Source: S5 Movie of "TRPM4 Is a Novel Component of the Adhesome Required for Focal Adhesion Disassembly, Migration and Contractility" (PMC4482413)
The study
The authors study TRPM4, a calcium-activated channel that conducts monovalent ions, in cultured cells, zebrafish larvae and mouse skin. In the zebrafish part they wound the tail of living, anaesthetised larvae and film the wound with or without 9-phenanthrol, a TRPM4 inhibitor.

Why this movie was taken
It is the inhibitor-treated member of a set of three; the other two show an untreated larva and one given DMSO, the solvent control. A wild-type (Tübingen) larva was kept in 20 µM 9-phenanthrol for 4 h from 72 h post-fertilization, then anaesthetised with tricaine, mounted in low-melting agarose and wounded in the tail with a 0.125 mm-diameter dissection needle. Single greyscale view, apparently transmitted light; no fluorescent marker is described. The text says one image every 2 min for 30 min, but the file has 27 frames, so the true interval is uncertain. No clock or scale bar is visible in the first and last frames.

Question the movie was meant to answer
How do the wound and the surrounding tail change over time after wounding in a larva treated with the TRPM4 inhibitor?

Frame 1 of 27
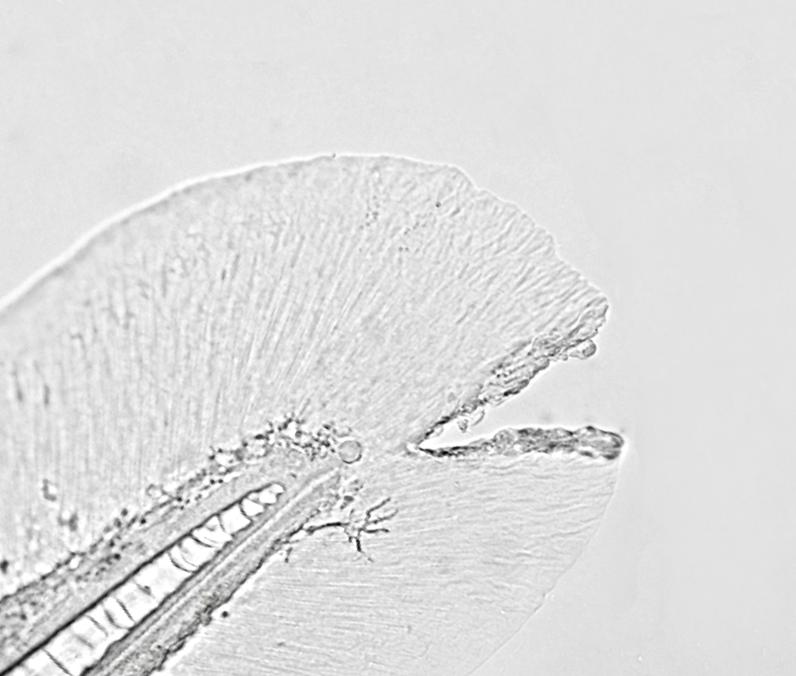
The tail fin fold of this three-day-old larva has been torn open, and its epidermis has begun to gather along the cut. The fold is a thin double sheet: two-layered epidermis on each face, stiffened by collagenous actinotrichia, the fine rays fanning toward the margin. It surrounds the tip of the notochord, whose large vacuolated cells keep the axis stiff. A vessel holding small round cells, probably blood cells, marks the ventral side of the notochord, and a branched melanophore lies just dorsal to the tip.

In other larval fin wounds, dilute bath water entering the tissue swells cells and releases ATP; the superficial layer then contracts like a purse string while basal cells crawl toward the wound, and calcium rises too (PMC7721437). TRPM4 opens when calcium rises and lets in sodium, depolarising the cell and so altering further calcium entry. Inhibiting it with 9-phenanthrol tests whether the channel helps drive this contraction and migration.

Here the slit runs from the fin margin almost to the notochord tip, and its two lips gape apart, probably because the cut released tension in the sheet. Both lips are thick, dark and crumpled, which suggests bunched or retracted epidermis, and rounded bodies on the ventral lip are probably damaged or detaching cells. Away from the cut, the rays remain largely orderly. One frame cannot show whether the lips are still contracting, or how the drug affects them.

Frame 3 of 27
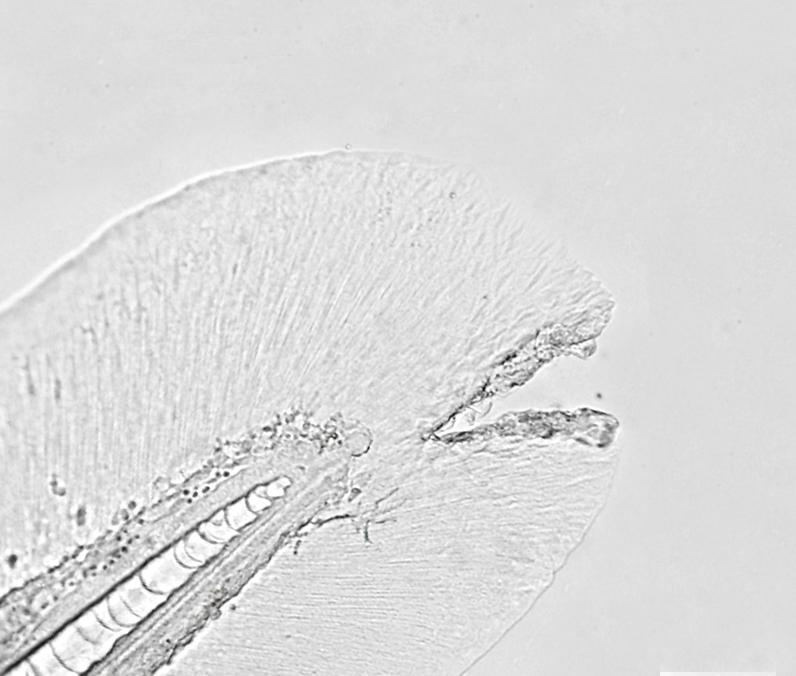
The wound is beginning to close despite the inhibitor. The two lips swing toward each other, mostly because the dorsal lip rises toward the ventral one, so the mouth of the slit narrows by roughly a quarter. Both lips also shorten a little, and the inner corner moves distally relative to the notochord tip. That pattern fits contraction along the cut edge, probably by actomyosin, which would pull the lips in like a drawstring. The dorsal lip's free end becomes blunter and thicker, as expected if epidermis is bunching there, and the actinotrichia beside it look wavier, which suggests compression.

The response already reaches far beyond the cut. The ventral fin fold slides distally past the still notochord, even more than a slit's length from the wound, by about 3% of the slit's length. In other lacerated larval fins, basal-cell movement starts at the wound and spreads away from it as a wave (PMC7721437), so this may be the same tissue-scale migration or a passive pull on the fold.

Elastic recoil of the fin or swelling could also contribute, and part of the apparent change in texture comes from a focus shift. No single epidermal cell can be seen crawling across the gap. 9-phenanthrol therefore has not abolished early movement, but whether it slows it requires the control larvae.

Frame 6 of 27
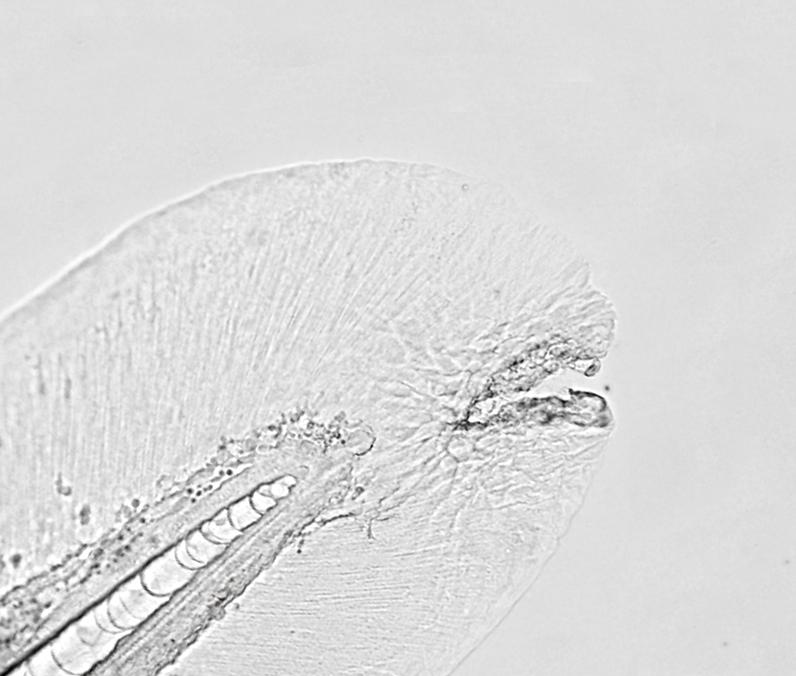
The wound is now contracting strongly enough to pull in the fin around it. The gap at the mouth shrinks by more than half, this time with the ventral lip bending toward the dorsal one. The inner corner moves further distally, and both lips shorten into denser masses. Most of this happens early in the interval and then slows.

The clearest local sign of inward pull is the set of folds that appears around the inner corner. They radiate through the fin dorsally, ventrally and back toward the melanophore, where straight actinotrichia lay before. A sheet drawn toward a contracting centre wrinkles this way, so active force now looks more likely than recoil or swelling alone. The ventral fin fold also slides distally faster than before, its outer part most, by about 7% of the original slit length. The notochord tip stays put, which argues against bending of the whole tail.

The force probably comes from actomyosin at the edge together with basal cells migrating further back; the long-range slide fits the second, but individual cells cannot be resolved. The polygonal outline beside the corner could be a cell or a fold. Vigorous, fin-wide movement is therefore possible in this 9-phenanthrol-treated larva.

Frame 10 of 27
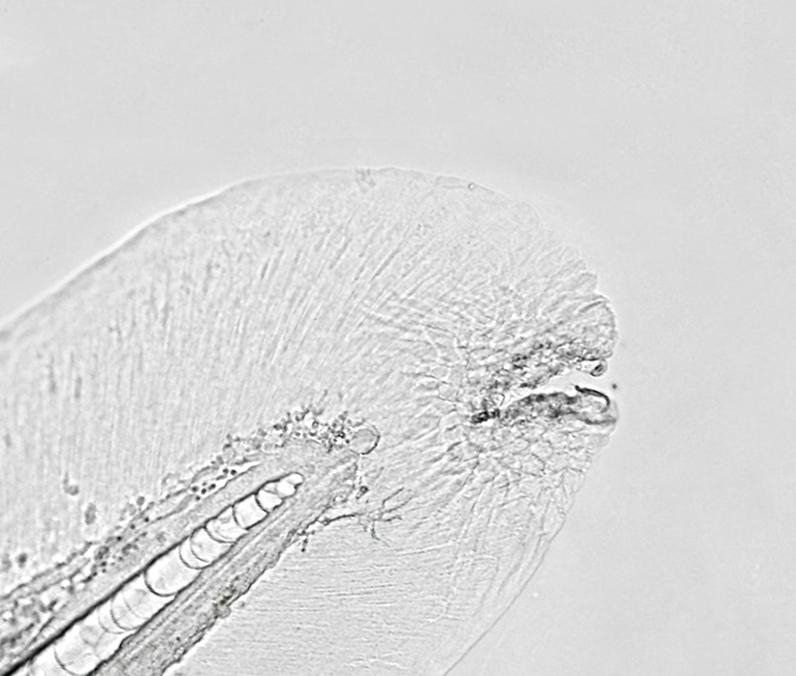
The wound keeps contracting, but more slowly at its mouth, while tissue behind it keeps streaming in. The mouth barely narrows, and the inner corner creeps distally into a compact dark knot, shortening the slit by perhaps a tenth. Folded tissue fills the innermost part of the cleft, so the lips now appear to press together there. Between the notochord tip and the knot, the sheet still moves distally at much the same rate as before, and the ventral fin fold continues to slide the same way.

A mesh of polygons emerges dorsal to the dorsal lip, and less clearly ventral to the wound. Their size and tiling fit epidermal cells, which supports reading the earlier lone polygon as a cell. The cells are probably crowding as the sheet moves inward, so that their borders or surfaces buckle into relief; swelling could do the same. A focus change around the middle of the interval also sharpens the mesh and the melanophore's branches, so those branches need not have extended.

The fin margin puckers on both sides of the wound, so the pull probably reaches the edge. Movement toward the wound therefore persists under 9-phenanthrol, but the outer lips have not fused, and whether the slowing at the mouth reflects the drug cannot be judged without the controls.

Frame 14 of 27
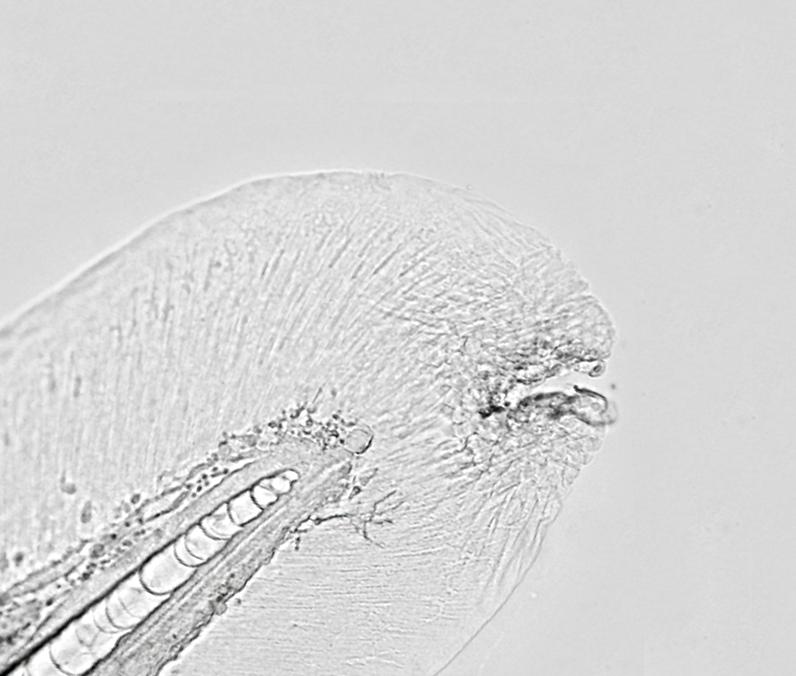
The wound has almost stopped closing at its mouth, although its inner end is still being drawn steadily outward. The dark knot at the inner corner moves further from the notochord tip, by about 6% of the original slit length, and becomes denser, while the outer lips do not fuse. The sheet between the notochord tip and the knot keeps moving distally as fast as before, so contraction, migration or both persist behind a stalled mouth, perhaps resisted by crowded epidermis and stiff actinotrichia.

Elsewhere the movement changes. The distal slide of the ventral fin fold comes to rest near the end of the interval, which suggests that the long-range part of the response has run out or been balanced by the stretched fold. The margin beside the ventral lip is meanwhile still drawn in a little.

The surrounding fin stays puckered. The epidermal mesh beside the wound fades abruptly midway as ray-like folds sharpen, so this is mainly a focus change and not evidence that the cells relaxed. No single cell can be followed crawling into the gap. The stall at the mouth does not show that 9-phenanthrol caused it. Small round cells, probably blood cells, lie in the caudal vessel ventral to the notochord.

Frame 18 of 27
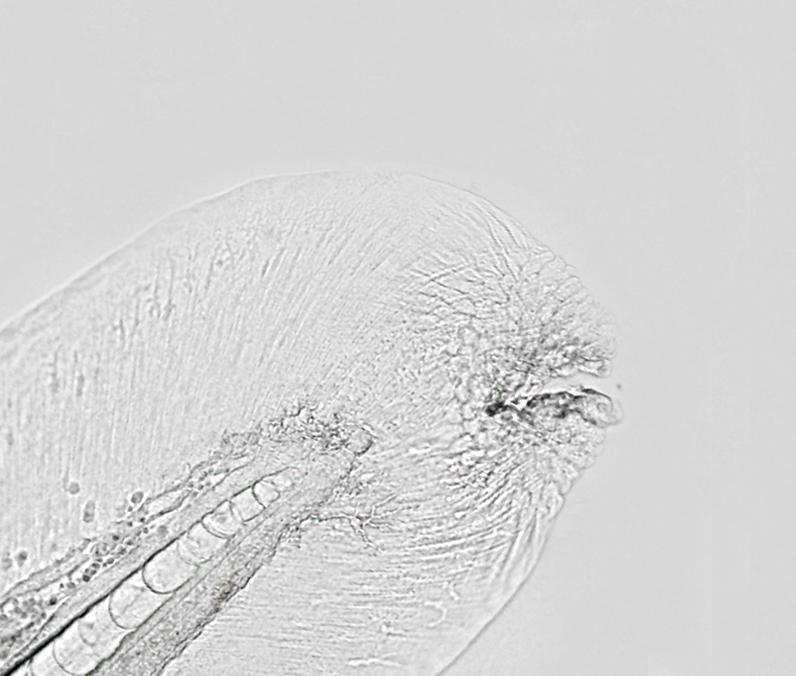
The mouth of the wound is at a standstill, but the fin around it is still being reshaped. The outer lips remain apart and the dark inner knot advances only slightly relative to the notochord, much less than before. The fin margin beside the ventral lip, however, keeps being drawn toward the wound at about its previous pace, by roughly a twentieth of the original slit length. Inward pull therefore probably continues, now going into gathering the flank instead of closing the mouth.

The actinotrichia on the dorsal side begin to bow away from the wound. Their middles shift dorsally while their distal ends remain directed toward the gathered epidermis, as slender rods do when compressed or bent from one end. The ventral fold no longer slides distally. Radiating folds and polygonal cell relief look more extensive, but the notochord tip blurs over the same period, so a drifting focal plane explains part of this and continued crowding is unproven.

Blood cells in the caudal vessel shift and cluster but stay sharply outlined, suggesting slow or intermittent flow, perhaps from tricaine or mounting. The isolated fin-fold cells near the vessel hold their positions, giving no sign of migration to the wound. Whether the incomplete closure reflects TRPM4 inhibition still depends on the controls.

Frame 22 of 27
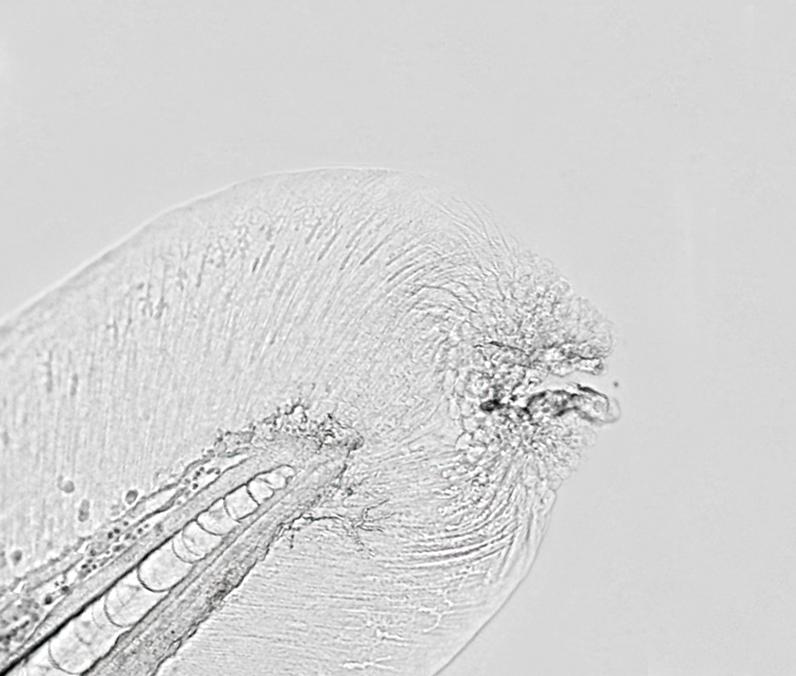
The outer mouth stays open and the knot nearly still, while the flanks of the wound continue to be gathered in. The fin margin beside the ventral lip is drawn in by about another twentieth of the original slit length and flattens. Rounded cell relief bulges from the ventral lip into the inner cleft, so the two lips come into contact over part of it although the outer ends do not fuse.

Actinotrichia now sweep in toward the wound as arcs on both sides. On the dorsal side their middles bow a further twentieth of the slit length away from the wound, and the ventral fold slips slightly back toward the body. This gradual displacement shows that the scaffold is really bending; the sharpening notochord tip indicates that refocusing makes the arcs clearer. Inward pull at the wound with elastic resistance or recoil in the rays would explain both movements, but the forces are not visible.

Rounded, sharply outlined cells crowd the inner corner, perhaps compressed, swollen or rounding up after damage. A round body at the tip of the tail shrinks to a small dark cap, as a fluid-filled bleb would if it emptied. Blood cells line up near the distal end of the caudal vessel and rearrange only slightly, consistent with slow or intermittent flow. The isolated fin-fold cells still do not approach the wound.

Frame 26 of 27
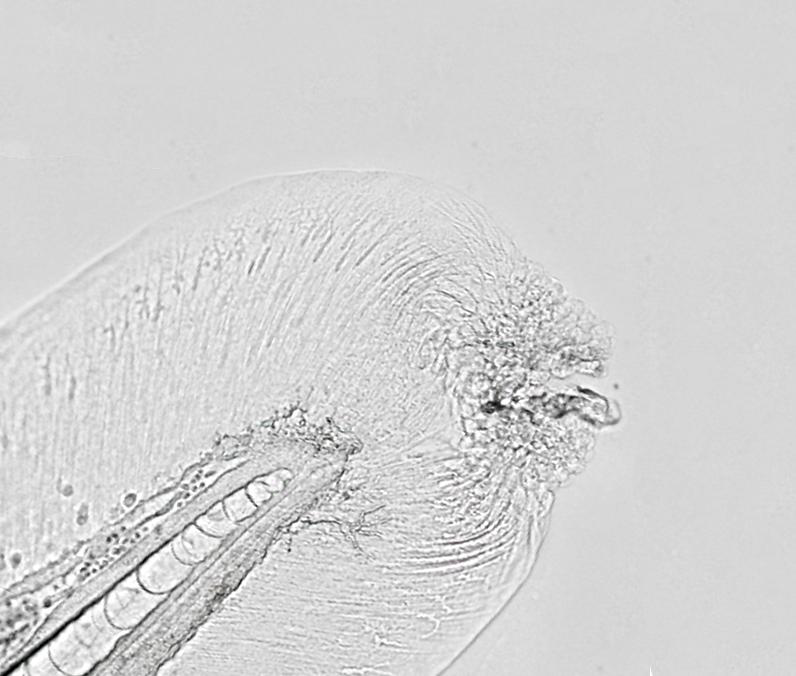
The wound's outer mouth is settled and open, but its flanks and inner cleft are still changing. The outer ends of the lips stay apart and the inner knot keeps its place relative to the notochord tip. Rounded cells of the ventral lip fill more of the inner cleft, so the remaining open cleft shrinks by roughly a third, mainly by losing its narrow inner end. The margin beside the ventral lip is drawn in by a further twentieth of the original slit length. The tissue therefore is not simply locked: a slow inward pull or continued cell movement probably persists, while the bent actinotrichia still arc toward the wound and shift little.

Densely packed, rounded cell relief now covers much of both flanks, and the fin margin beside the slit looks scalloped. Early in the interval these features are already present while the notochord tip and melanophore are sharp, the same tissue plane in which the flanks looked smooth ten frames before. The crowding is therefore largely real, although later blurring of the tip makes it stand out more. Buckling, swelling and rounding up of damaged cells remain possible causes.

Blood cells regroup in the caudal vessel without clear net travel, and the isolated fin-fold cells nearby hold still. Under 9-phenanthrol, this larva closed its mouth quickly at first and then stalled there before the outer lips fused; only the untreated and DMSO larvae can show whether TRPM4 inhibition caused that stall.

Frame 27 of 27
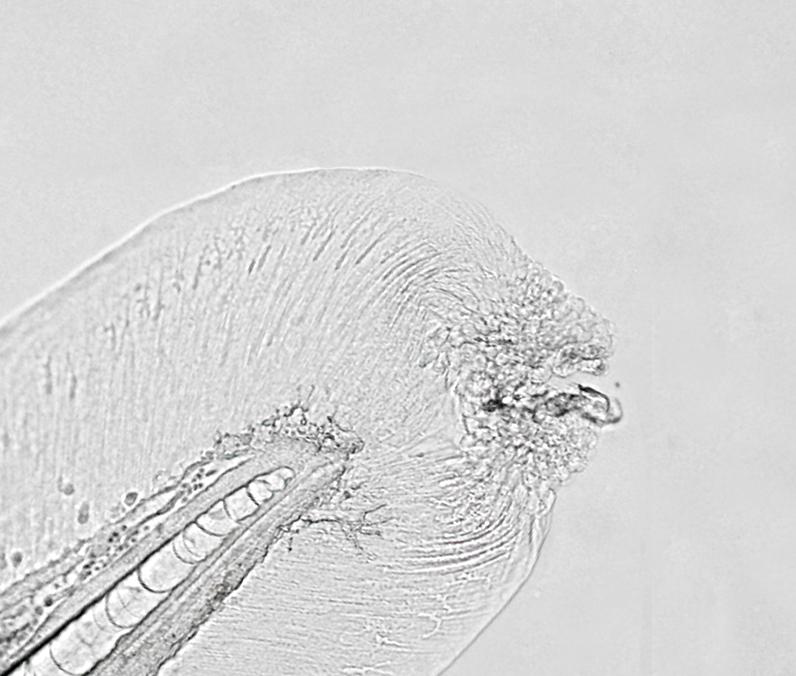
The wound does not visibly close further in this last interval: both lips, the inner knot and the bent actinotrichia hold their places relative to the notochord tip. The fin margin far from the wound comes out sharper, but its outline is nearly the same, so this is a small focus change rather than new tension in the fin. The rounded cell relief on both flanks persists despite that change, which modestly supports real crowding or rounding of epidermal cells, though not its cause.

Blood cells in the caudal vessel are regrouped and look sparser in places, while the isolated fin-fold cells stay put. Flow is slow at most, but separate snapshots cannot exclude intermittent movement.

The larva thus ends with a gathered, puckered fin and a wound whose inner cleft is largely filled while its outer lips remain unfused. 9-phenanthrol did not prevent early contraction here; whether TRPM4 inhibition limited its extent or speed depends on the untreated and DMSO larvae.

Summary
The larval fin fold is two epidermal sheets stiffened by actinotrichia. In other larval fin wounds the superficial layer contracts like a purse string and basal cells crawl toward the cut (PMC7721437); calcium, and possibly TRPM4, could influence both. In frame 1 the slit gapes from the fin margin nearly to the notochord tip. By frame 6 the mouth has narrowed by more than half, the inner corner has moved distally and folds radiate around it. The whole ventral fin fold, even far from the cut, slides distally until about frame 13, so the response is fin-wide and active force is likely. The mouth then stalls, but reshaping continues: the inner corner advances to about frame 16, the margin beside the ventral lip is drawn in steadily until about frame 26, and rounded cells fill the inner cleft. From about frame 14 actinotrichia bow into arcs. At frame 27 only the outer lips remain clearly apart.

The interval is uncertain: at 2 min per frame, the fast phase lasts about 10 min and the movie about 52 min; if the total is 30 min, about 6 min.

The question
The movie answers the descriptive question clearly. In this 9-phenanthrol-treated larva, the mouth closes quickly (frames 1–6), slows (6–10) and then stays open. The surrounding tail keeps changing for longer: the epidermis gathers, the margin puckers and is drawn in, and the ray scaffold bends, while the notochord tip stays nearly still.

It answers only partly what drives closure, because no single cell can be followed crawling and force is inferred from movement and shape. Early contraction clearly survives the drug. In the companion movies, the untreated and DMSO larvae end with a fin fold narrowed much more strongly: the ventral fold's height beyond the notochord tip falls by roughly two fifths and a quarter, against about a twentieth here. The DMSO wound's mouth pinches shut within a few frames, although the untreated one also keeps a shallow notch. That suggests weaker fin-wide gathering with the inhibitor, but it is one larva per condition with unmatched wounds. 9-phenanthrol also blocks other channels (PMC9277609), so TRPM4 itself is not isolated. Several animals per group and matched wound sizes are needed.

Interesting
1. Rounded relief and a scalloped margin are present in frames 23–24, when the notochord tip and melanophore are as sharp as in frames 13–14, which lacked them. The change is therefore probably real. It could mean crowding, osmotic swelling or damage. Membrane-labelled confocal stacks in normal and isosmotic medium would separate these.

2. Dorsal actinotrichia move away from the wound from about frame 14, and the ventral fold slips slightly back, while the margin is still drawn in. The scaffold may be buckling under the pull or recoiling against it. I am confident of the bending, but not of its mechanical role. Laser-cutting the edge late, or blocking myosin, would show whether tension persists; actinotrichia mutants would test resistance.

3. A round body beside the notochord tip looks larger in frames 6 and 14 than in frame 1, then shrinks to a small cap between frames 18 and 20 and is still absent when sharp focus returns at frames 23–24. It is probably a fluid-filled bleb that swelled and collapsed; loss of focus alone is unlikely. My confidence in its nature is low. Z-stacks with a membrane label and a fluid-phase dye would test this.

